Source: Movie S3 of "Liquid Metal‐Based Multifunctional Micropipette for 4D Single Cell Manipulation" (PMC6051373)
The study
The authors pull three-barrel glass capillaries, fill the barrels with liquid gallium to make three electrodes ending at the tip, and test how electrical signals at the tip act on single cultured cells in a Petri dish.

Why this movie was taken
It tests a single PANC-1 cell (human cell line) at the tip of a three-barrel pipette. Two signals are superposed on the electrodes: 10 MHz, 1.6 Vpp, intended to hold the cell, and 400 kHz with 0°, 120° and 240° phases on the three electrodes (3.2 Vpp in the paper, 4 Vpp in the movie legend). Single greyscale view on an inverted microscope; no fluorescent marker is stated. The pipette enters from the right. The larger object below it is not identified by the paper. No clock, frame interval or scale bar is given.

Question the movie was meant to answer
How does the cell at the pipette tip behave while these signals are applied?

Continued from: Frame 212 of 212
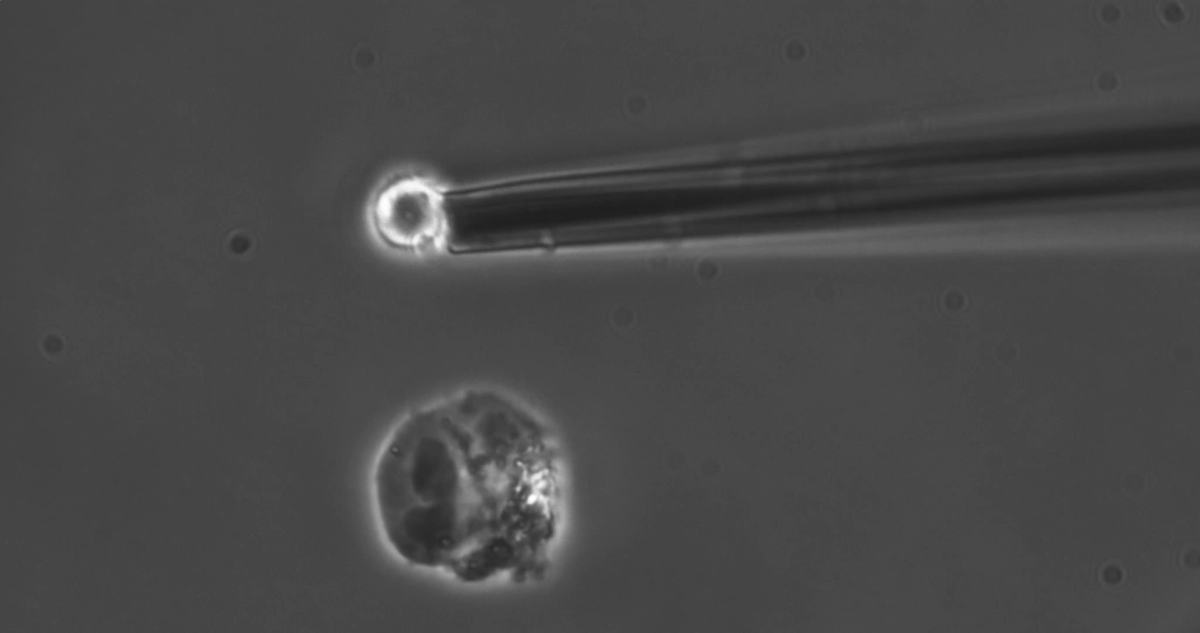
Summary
A rounded PANC-1 cell behaves electrically as conducting cytoplasm inside a thin insulating membrane. At 10 MHz the field largely bypasses the membrane and can draw the cell toward the electrodes. At 400 kHz, three phases make a rotating field, and the cell's lagging polarization can give a torque.

The cell stayed seated on the tip from frame 1 to 212 and spun mainly in the image plane, clockwise in this view. Its outline structures left the glass along the lower edge, passed the free side and returned to the glass along the upper edge. A dark knob made six passes along the lower edge, near frames 17, 52, 102, 138, 168 and 196, so five successive turns took about 35, 50, 36, 31 and 28 frames. The long turn contained a slow passage around frames 60 to 80. A ring-like feature beside the glass kept its place while the outline moved past, so it did not mark the turning. The cell showed no obvious swelling or breakdown. With no clock, these frame counts cannot be converted to seconds.

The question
The PANC-1 cell stays at the tip and spins repeatedly in one direction. The knob's passes show this best, supported by the compact face near frames 23, 56, 107, 143 and 206 and by the wisps that slide along the upper rim into the glass. A roll about the pipette's long axis as it appears in the image would instead sweep surface across the middle of the cell, which was not the main motion. The knob leaves view partway round, so the axis is probably tilted from the line of sight.

The movie answers how the cell behaves clearly, but why only partly. In other devices a rotating field spins cells in the plane of that field (PMC8433418), at a speed set by torque against viscous drag (PMC6752768), and one signal can turn a cell while a second confines it (PMC7143223). Without a field-off or single-signal period here, adhesion could help hold the cell, and the 400 kHz torque remains likely but unproven.

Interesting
First, the PANC-1 cell's turning was uneven: it slowed to about 2° per frame around frames 60 to 80, then each turn became shorter. The same part of the outline passed freely on other turns, so a temporary catch on the glass is likely, although a varying drive is possible. Confidence is high for the pattern, low for the cause. Recording the voltages and comparing coated with uncoated tips would test this.

Second, the dark knob persisted through six passes and stood out more in the last three, flattening into a streak in the last two. It is probably a lasting membrane fold or attached fragment; confidence is high that it persists, low on its identity. Membrane and actin dyes with rapid z-stacks could distinguish these.

Third, three electrodes around the pipette's end might be expected to spin the cell about the pipette's axis, yet the spin looks mainly in-plane. Perhaps the pipette slopes steeply toward the dish, or the cell sits off-centre in the field; the rise and fall of the bright body during turns fits an off-centre or lopsided cell. Confidence is high for the in-plane motion, low for the reason. Measuring the pipette's angle and reversing the phase order, which should reverse the spin, would test this.

